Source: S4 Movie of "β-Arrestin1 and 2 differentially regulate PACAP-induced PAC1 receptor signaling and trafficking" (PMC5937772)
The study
The authors ask how two scaffold proteins, β-arrestin1 and β-arrestin2, take part in the signalling and trafficking of PAC1R, a G protein-coupled receptor for the neuropeptide PACAP. They use HEK293T cells, HeLa cells and mouse neurons.

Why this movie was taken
It is the β-arrestin2 recording in neurons, a more biologically relevant cell than a cell line; a companion movie shows β-arrestin1. Primary cortical neurons from embryonic day 16 ICR mice were infected at 3 days in vitro with lentiviruses carrying PAC1R-SmBiT and LgBiT-β-arrestin2. These are two parts of a split luciferase (NanoBiT): light is produced when receptor and arrestin come together, so white on black reports their interaction, not either protein alone. Single panel, bioluminescence microscope. The paper's imaging used 1 µM PACAP; a label in the frames marks the period after stimulation. The printed clock runs from 00m00s to 45m00s in the last usable frame; the exact moment of PACAP addition on this clock is not known. Scale bar 10 µm.

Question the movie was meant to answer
Does the receptor–β-arrestin2 signal in neurons change after PACAP, and if so when and where in the cell?

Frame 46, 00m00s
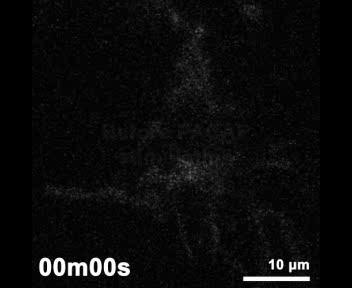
These cortical neurons carry PAC1R, a receptor for the neuropeptide PACAP, which typically couples to Gs and raises cAMP, and in some settings also to Gq and calcium. In GPCRs generally, agonist binding lets kinases phosphorylate the receptor's intracellular regions. β-arrestin2, mostly cytosolic at rest, then docks there, uncouples the G protein, and can promote endocytosis or scaffold further signalling. The experiment asks whether PACAP drives this docking in neurons, and whether it occurs in the soma, the neurites or both. SmBiT and LgBiT bind each other only weakly, so light comes mainly where receptor and β-arrestin2 are held together, provided luciferase substrate is available.

At the start, the neurons show only a low level of interaction. Weak, grainy signal lies over a broad central region, probably one or more cell bodies, and along thin neurites, including a long process to one side. No outlined membrane or distinct puncta stand out, though so few photons could hide them, and faint ghost lettering crosses the middle. This looks like a basal state, perhaps from some ligand-independent coupling or chance complementation between overexpressed partners. It cannot tell us how much receptor or arrestin each compartment contains.

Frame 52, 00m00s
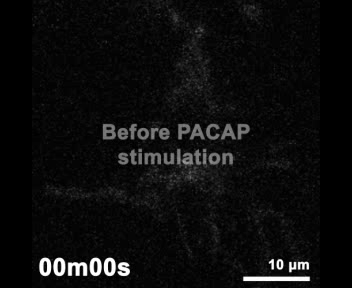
The neurons are still unstimulated, and nothing has changed in them: the clock stays at zero and the same grain pattern persists in the cell-body region and neurites, so this is most likely one exposure held on screen and says nothing about whether the baseline is steady. The faint lettering noted earlier is now readable as "Before PACAP stimulation", which confirms that the weak receptor–β-arrestin2 signal in the cell-body region and processes exists before any peptide is added.

That weak signal therefore can't be a response to the added PACAP. Besides constitutive coupling or chance complementation, a little PACAP released by the cultured neurons themselves could contribute, since some cortical neurons are known to make it; this movie cannot separate these sources. It does provide the reference: PACAP-driven recruitment should appear as a rise above this level, in the soma, the neurites or both.

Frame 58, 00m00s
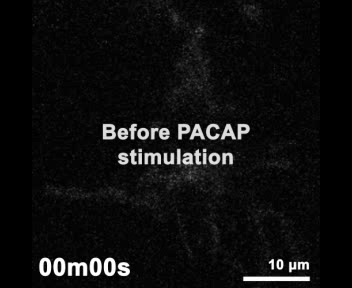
The neurons remain in their basal state and show no new biology here: receptor–β-arrestin2 signal keeps the same faint grain in the cell-body region and along the neurites while the clock stays at zero. Only the caption has strengthened, so this is still the same held exposure, and the unchanged signal cannot be taken as evidence that basal coupling is stable over minutes.

What the exposure does offer is a spatial baseline. The interaction signal widens from a tapering process into the cell-body region and continues into several thinner neurites, so both reporter halves probably reach the processes as well as the soma before PACAP is added. If so, a later rise confined to one compartment would be hard to blame on missing reporter elsewhere, although differences in expression, cell thickness or focus could still favour the soma.

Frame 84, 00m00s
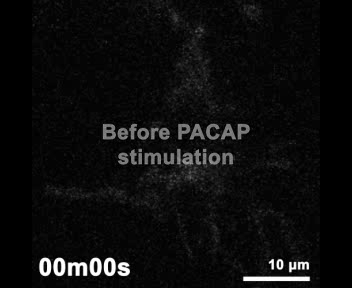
The neurons are still at rest, with no visible change in receptor-arrestin coupling: the clock remains at zero and the same weak signal occupies the cell-body region and neurites. Only the caption is fading, which does not mark PACAP addition, so this still looks like the same held exposure and adds no information about how stable the basal state is.

Because the reporter gives light only from complemented pairs, the dim parts of these cells may still hold plenty of unpaired PAC1R and β-arrestin2. That free pool is what PACAP would be expected to draw on. If the peptide drives docking, light could rise within minutes without new protein synthesis, first wherever active receptor sits at the surface. This is a prediction, and nothing here yet tests it.

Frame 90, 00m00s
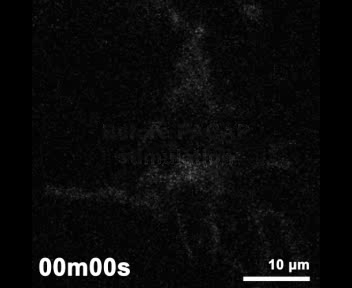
The neurons remain at rest: receptor-β-arrestin2 signal keeps the same grain while the clock stays at zero. The slight apparent gain at the centre comes from the caption clearing, so it is not recruitment.

With the lettering almost gone, basal coupling looks uneven across the cell-body region. The interaction signal is strongest in a patch near the base of the side process and weaker in the tapering part opposite, with a dim zone several micrometres wide between them. That zone could be the nucleus of a single soma: PAC1R is a membrane protein, and β-arrestin2 is known from other cells to be actively exported from the nucleus, so few pairs should form there. It could equally be a gap between two neighbouring cells, and faint residual lettering still blurs it. If PACAP later brightens the signal, a dim centre surrounded by light would favour the nucleus.

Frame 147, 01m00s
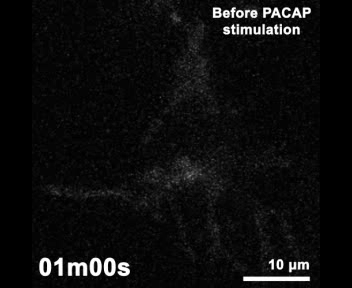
The neurons keep their basal receptor–β-arrestin2 coupling in the same places through the first minute, still before PACAP, but its level is not quite steady. The clock is now running and the grain differs between exposures, so this is the first real test of the baseline: over two new exposures the interaction signal gains about a tenth in the tapering part and about a fifth in the patch near the base of the side process, while the thin neurites hardly change. Substrate still entering the cells, slow extra pairing or a small focus shift could each do this. A later rise will therefore have to be steeper than this drift to count as a response.

With the lettering gone, the dim zone remains, roughly 8 µm across. It is not empty, since a faint haze above the surrounding background fills it. A thin strand of signal also runs down from the tapering part along one flank and stops short of the soma's base. This fits a single soma with signal around its nucleus, the taper probably being the base of a major dendrite, although a gap between cells lit by its bright neighbours is not excluded without a nuclear marker.

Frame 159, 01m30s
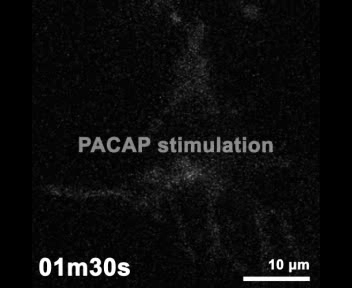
The neurons show no PACAP response yet: receptor-β-arrestin2 signal keeps the same strength and layout in the soma, tapering process and neurites. The caption now announces stimulation, which marks where the stimulated period begins in the edited movie, at about 01m30s, but not necessarily the moment the peptide was added. The grain matches the 01m00s exposure, so this is that image held under an advanced clock. It therefore cannot show that coupling fails to respond within 30 seconds. A small patch of signal beyond the taper, probably part of another neurite or cell, was hidden by the earlier label and is not new recruitment.

If PACAP has just arrived, it must still diffuse to the cells, bind PAC1R and activate it, and kinases must probably phosphorylate the receptor before β-arrestin2 docks stably. For other GPCRs these steps take seconds to minutes, so the next fresh exposures are the real test.

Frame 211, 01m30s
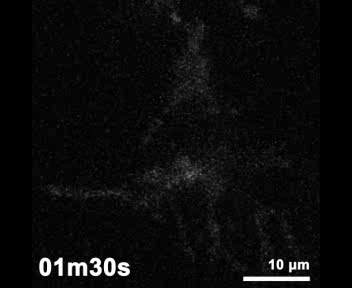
The neurons show no change in receptor–β-arrestin2 coupling. The clock stays at 01m30s and the soma, tapering process and neurites keep the same grain while the caption comes and goes, so this is still one held exposure. It can show neither a PACAP response nor a delay in one.

With the caption gone, faint interaction signal can again be followed down one flank of the dim zone, and a diffuse band reaches from the bright somatic patch toward the side opposite the long process, perhaps another neurite. Both were hidden rather than newly recruited. They fit the single-soma reading with a dim nucleus, but add no independent evidence. This layout is the reference for judging where any later rise begins.

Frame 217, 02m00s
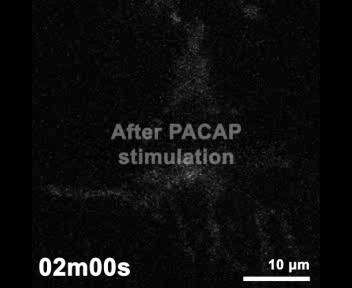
The neurons show no measurable PACAP response yet. The receptor-β-arrestin2 signal in the soma, tapering process and neurites keeps the same grain although the clock now reads 02m00s, so the earlier exposure still appears to be held on screen. The apparent extra light over the dim zone is the returning caption, which also hides the flank signal. This half-minute therefore cannot be counted as a lag in recruitment.

Once fresh exposures arrive, the time course will matter as much as the height of any rise. In other cells, some GPCRs release β-arrestin soon after it docks at the plasma membrane, giving a brief signal, while others keep it bound as they enter endosomes, giving a signal that lasts many minutes. Either could follow here. A sustained rise would suggest durable or repeatedly renewed coupling, but would not by itself show that the receptor had been internalised.

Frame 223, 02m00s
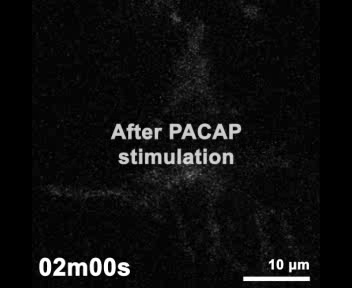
The neurons show no visible change in receptor-β-arrestin2 coupling. The clock stays at 02m00s and the soma, tapering process and neurites keep the same grain, so this is still the held exposure. Only the caption over the dim zone has strengthened, and it tells us nothing about whether PACAP has begun to act.

When a response can be read, its location will need care. PACAP is a peptide that does not readily cross membranes, so it should first engage PAC1R at the cell surface, while receptor still in the secretory pathway would stay out of reach. Thin neurites have much surface for their volume, so coupling there could rise steeply relative to its own baseline. The thicker soma would still give more photons and might seem to respond first simply because its rise is easier to detect. Each compartment should therefore be compared with its own starting level.

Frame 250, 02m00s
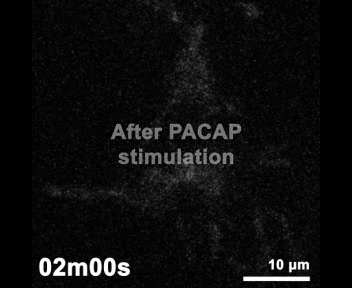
The neurons now give their first fresh reading in the period labelled as after PACAP, and receptor–β-arrestin2 coupling is only slightly higher. A new grain pattern replaced the held exposure while the clock stayed at 02m00s, so image and clock are not tightly aligned and any lag is uncertain by at least tens of seconds.

The interaction signal gains a little over a tenth in the tapering process, about a tenth in the visible lower part of the soma's base and a similar share in the long side process, while the thinner neurites stay near their starting level. A gain this small is no larger than the drift seen before stimulation, so it cannot yet be called recruitment; slow substrate entry or a small focus shift would look the same. If PACAP has reached the cells, most receptors have probably not yet gained a stably docked arrestin, perhaps because phosphorylation is still under way.

The lettering hides much of the soma's upper base and the dim zone, so the spread of signal there cannot be compared with the earlier exposure.

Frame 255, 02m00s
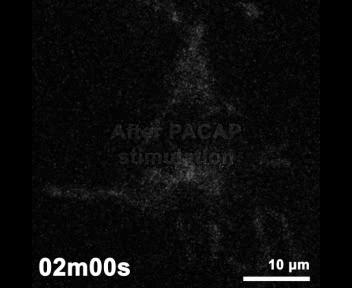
The neurons show no further change in receptor-β-arrestin2 coupling: the clock stays at 02m00s and the soma, taper and neurites keep the same grain, so this is one exposure held while the caption fades. The clearing caption uncovers signal at the soma's base, where a small brighter spot borders the dim zone. Because lettering hid this spot before, it cannot be taken as newly formed.

The dim zone stays dark beside its faint flank, as expected if it is the nucleus and any early docking is confined to membranes around it.

NanoBiT pairing is reversible, so its light can fall as well as rise. Each exposure, however, sums photons over its duration. If PACAP is already causing brief receptor-arrestin encounters, they would be averaged into this weak glow, and only a lasting increase in paired molecules would stand out.

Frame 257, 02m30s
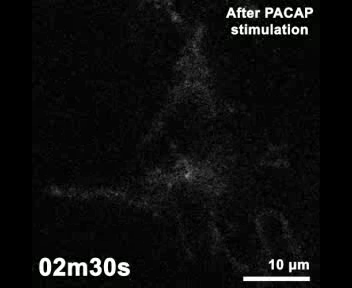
The neurons show no step in receptor-β-arrestin2 coupling yet, but this is a genuinely new exposure and the first with the soma unobstructed since the stimulated period began. The soma, tapering process and long side process stay at the level of the exposure before, although small gains have added up since the start of the recording to about a third more light in the taper and soma base. Part of that came before the label, so it cannot be credited to PACAP. The small spot at the soma's base is slightly more compact and brighter. It could be receptor and arrestin gathering at a membrane patch or perinuclear compartment, but it was already present and the gain is within photon noise.

The thin neurites, including the looped one, look a little more continuous without clearly gaining light, so this may be sampling or focus and not recruitment along their membranes. The dim zone remains dark, with a strand of signal along one flank, and may still be a nucleus.

If PACAP has reached the cells, receptor activation and G-protein signalling could already be under way, since this reporter detects neither; stable arrestin docking probably lags behind.

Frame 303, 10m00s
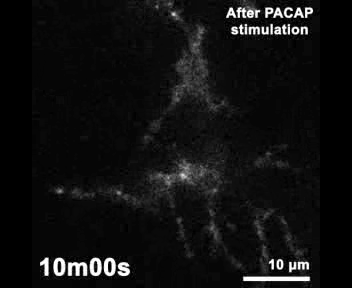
The neurons now respond: receptor-β-arrestin2 coupling climbs over several minutes. The gain is slight at 03m30s, visible by about 05m00s and clear by 07m30s, and the signal is still growing at 10m00s, when soma base, taper and looped neurite are almost twice as bright as at 02m30s and the long process about half as bright again. All have made roughly 40% of their gain by 05m00s, with no spreading front. This fits bath-applied PACAP activating receptors in every compartment, with arrestin probably docking as phosphorylated receptor accumulates. Better focus or substrate supply could contribute, as there is no untreated neuron for comparison.

Coupling also becomes patchier. Two spots persist along the long process and the thin neurites look beaded, perhaps from receptor clusters, endosomes or simply varicosities. The spot at the soma's base has strengthened beyond noise.

The flank strand now reads as a short process that leaves the taper and ends before the soma base, so it is no nuclear rim. On the opposite side, however, faint signal bridges taper and base, and the dim zone is brighter than the ground outside. A single soma around a nucleus remains the likelier reading, though glow from two neighbouring cells could fill a gap.

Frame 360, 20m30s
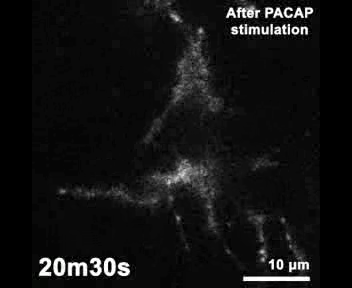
The neurons go on building PAC1R–β-arrestin2 coupling through this interval, more slowly than before but without levelling off or fading. By 20m30s the interaction signal is about a fifth stronger in the taper and a quarter to a third stronger in the soma base than at 10m00s. Either complexes last many minutes and accumulate or, with PACAP presumably still present, new ones form faster than old ones come apart. Some other GPCRs bind arrestin only transiently (PMC7404097), which is not the pattern here.

Coupling is also being redistributed. At the soma base the sharp spot gives way to a broader patch, while thin neurites gain little overall, lose some of their continuous signal and show more discrete beads. A pair low on the looped neurite is distinct by about 14m30s and stays roughly in place. Complexes may be gathering in endosomes or membrane clusters, as other GPCRs do, but varicosities or small focus changes could look similar. Without an endosome marker, internalisation remains a guess.

The long process keeps a nearly constant amount of signal. The spot at its tip persists, while the inner one blurs into a more even band and reappears near the same place, as an anchored cluster or a varicosity would.

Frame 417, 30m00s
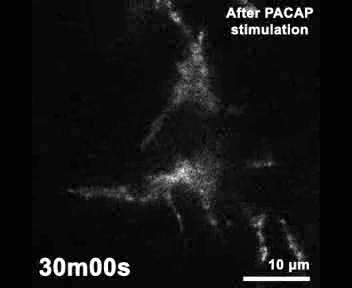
The neurons still add PAC1R–β-arrestin2 coupling, slowly: between 20m30s and 30m00s the interaction signal gains roughly a seventh in both soma base and taper and about a quarter in the looped neurite. Accumulating long-lived complexes or continual re-docking under persisting PACAP still fit equally well, and a continued rise argues against major substrate depletion.

The outer neurites are now changing. Signal in the two thin neurites below the soma shortens progressively toward the cell by a few micrometres, and the long process loses its bright tip, its visible end receding about 1.5 µm. The distal half of the long process dims by about a quarter while its proximal part brightens by a similar amount, so its total light hardly changes. That favours material moving toward the soma, as in retraction, over simple local uncoupling or loss of focus, though neither is excluded. On one thin neurite a bead holds its position while signal beyond it fades, so there the whole neurite is not simply being pulled in.

The link across the looped neurite also fades, while its two limbs brighten. Several beads there blend into longer segments, which makes fixed endosome-like clusters less certain.

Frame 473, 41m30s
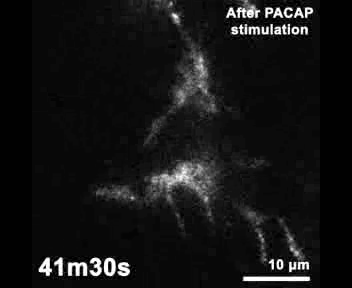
The neurons keep gaining PAC1R–β-arrestin2 coupling at 41m30s: since 30m00s the soma base has brightened by more than a quarter and the taper by about a fifth, the base patch spreading more evenly. After about 40 minutes of labelled stimulation coupling has not reached a plateau; receptor location, surface or endosome, remains unresolved.

The long process changes most. Its visible end recedes steadily, about 4 µm in 11.5 minutes, and becomes blunt, while a spot nearer the soma barely moves. Its outer part loses half its light and the part nearer the soma gains as much, so the total stays level. That pattern favours distal retraction, with complexes carried or compressed inward, over local loss of complexes or tilt out of focus. Young neurites are known to extend and retract spontaneously, and PACAP promotes axon outgrowth in cultured hippocampal neurons (PMC4373823), so without untreated neurons I would not blame the peptide.

One thin neurite below the soma shortens until about 36m30s and then re-extends, while the looped neurite's link is faintly back. A stretch between soma and looped neurite brightens to twice its strength, suggesting they belong together. A spur at the taper's tip disappears while a thin link to the neurite beyond becomes clearer, suggesting they too are continuous.

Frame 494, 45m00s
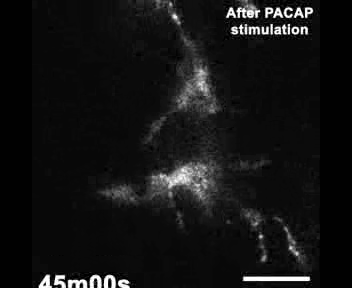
The neurons hold their highest PAC1R–β-arrestin2 coupling at the last usable exposure: the soma base gains nearly another tenth by 45m00s, while the taper as a whole levels off. There is no sign of general uncoupling. Durable complexes and repeated re-docking remain indistinguishable.

Signal in the taper concentrates toward its wide end while its upper part narrows into a thin link with the neurite beyond, supporting their continuity. The notch at the taper's wide end fills in and the faint bridge beside the dim zone brightens, so a single soma around a dim nucleus gains ground. The long process's tip becomes pointed and recedes roughly another 0.6 to 1 µm, only a little slower than before, while its light keeps shifting toward the soma. Signal in the two thin neurites below the soma shortens or breaks up; retraction, local loss of complexes and defocus all remain possible there.

Overall, coupling rose within minutes of labelled stimulation in both soma and neurites, then kept increasing more slowly in the cell body. Without a vehicle control or endosome marker, PACAP dependence and internalisation are not proven here.

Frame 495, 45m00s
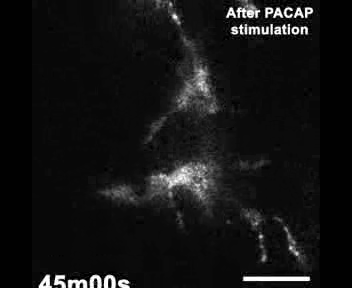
The neurons show no further change in receptor-β-arrestin2 coupling: the clock stays at 45m00s and the soma base, taper and neurites keep the same layout. This is the last exposure held on screen, so it adds no time to the rise. The slightly smoother look of the short process beside the dim zone is compression, not a gain in complexes.

The final layout does help with the anatomy. The short process joins the taper's corner by a thin link, then angles outward and ends without reaching the soma base. It is therefore more likely a fine neurite than a rim of cytoplasm, and gives no support for a nucleus. The other side of the dim zone does: a faint band of signal runs from the soma base to the taper there, and the zone itself, about 7 to 8 µm across, glows weakly above the ground outside. A single soma with a nucleus seen through thin cytoplasm is the better fit, although blur from two closely placed cells could imitate it. The fine ring-like texture in the soma base is at the grain limit and should not be read as endosomes.

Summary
PAC1R is a neuronal receptor for PACAP. In GPCRs generally, agonist binding leads kinases to phosphorylate the receptor, and β-arrestin2 then docks, limiting G-protein coupling and often promoting endocytosis. Here NanoBiT reports only the receptor–arrestin pairing.

Before stimulation (00m00s–01m00s), these neurons show weak coupling in the apparent soma base, taper and neurites, drifting up by 10–25% in the cell body. The stimulated period is labelled from about 01m30s, but held exposures blur the true addition time, and there is no step by 02m30s. Coupling then climbs, visibly by 05m00s and clearly by 07m30s, nearly doubling by 10m00s. It does not plateau: the soma base roughly doubles again by 45m00s and the taper gains about two thirds, so complexes either accumulate or re-form faster than they part.

Coupling also redistributes. By 45m00s it spreads more broadly across the soma base and gathers toward the taper's wide end, while several outer processes shorten or lose signal. The central dim zone is probably a nucleus, but a gap between cells is not excluded.

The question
Largely answered for this cell. Receptor–β-arrestin2 coupling clearly increases after labelled PACAP stimulation: compare 00m00s and 01m00s with 20m30s and 45m00s. It rises fastest between about 03m00s and 10m00s, then more slowly to the end. Early on, soma base, taper and neurites rise together with no visible spreading front; later growth is strongest in the soma base, and the thin neurites below it gain little. The lag is uncertain because addition is untimed and the 02m00s clock is shared by old and new exposures.

This recording alone cannot prove that PACAP caused the rise, because it has no vehicle control and light was already drifting up. In the companion recordings of a β-arrestin1 neuron and a β-arrestin2 HeLa cell, light peaks near 05m00s and then falls, so the same protocol does not always give a steady rise; with one cell each, the difference cannot be assigned to the arrestin or cell type. Surface and endosomal complexes cannot be told apart. For the related VIP receptor VIPR1 in HEK293 cells, β-arrestin2 passes from plasma membrane to endosomes within about 5 minutes of agonist (PMC10907292), so endosomal complexes are plausible.

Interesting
1. The long process's visible end recedes about 7 µm by 45m00s, mostly after 20m30s, yet its total light stays nearly constant as the part nearer the soma brightens. This favours retraction with inward movement of complexes over local uncoupling or defocus. Confidence that it is retraction is moderate to high; that PACAP causes it, low. Test: a membrane marker with z-stacks, comparing vehicle with PACAP.

2. A bead pair low on the looped neurite forms by about 14m30s, and signal remains near that position at 45m00s. This could be anchored receptor clusters, stalled endosomes or varicosities. Confidence in any one is low, because neighbouring beads sometimes merge. Test: Rab5, clathrin and volume markers, with endocytosis blocked.

3. Coupling exists before added PACAP and creeps upward. It could reflect constitutive activity, neuron-released PACAP, slow substrate entry or chance complementation through overexpression. Confidence in the signal is high; in its cause, low. Test: a PAC1R antagonist, PACAP-deficient neurons, phosphorylation-deficient receptor and a non-interacting LgBiT control.

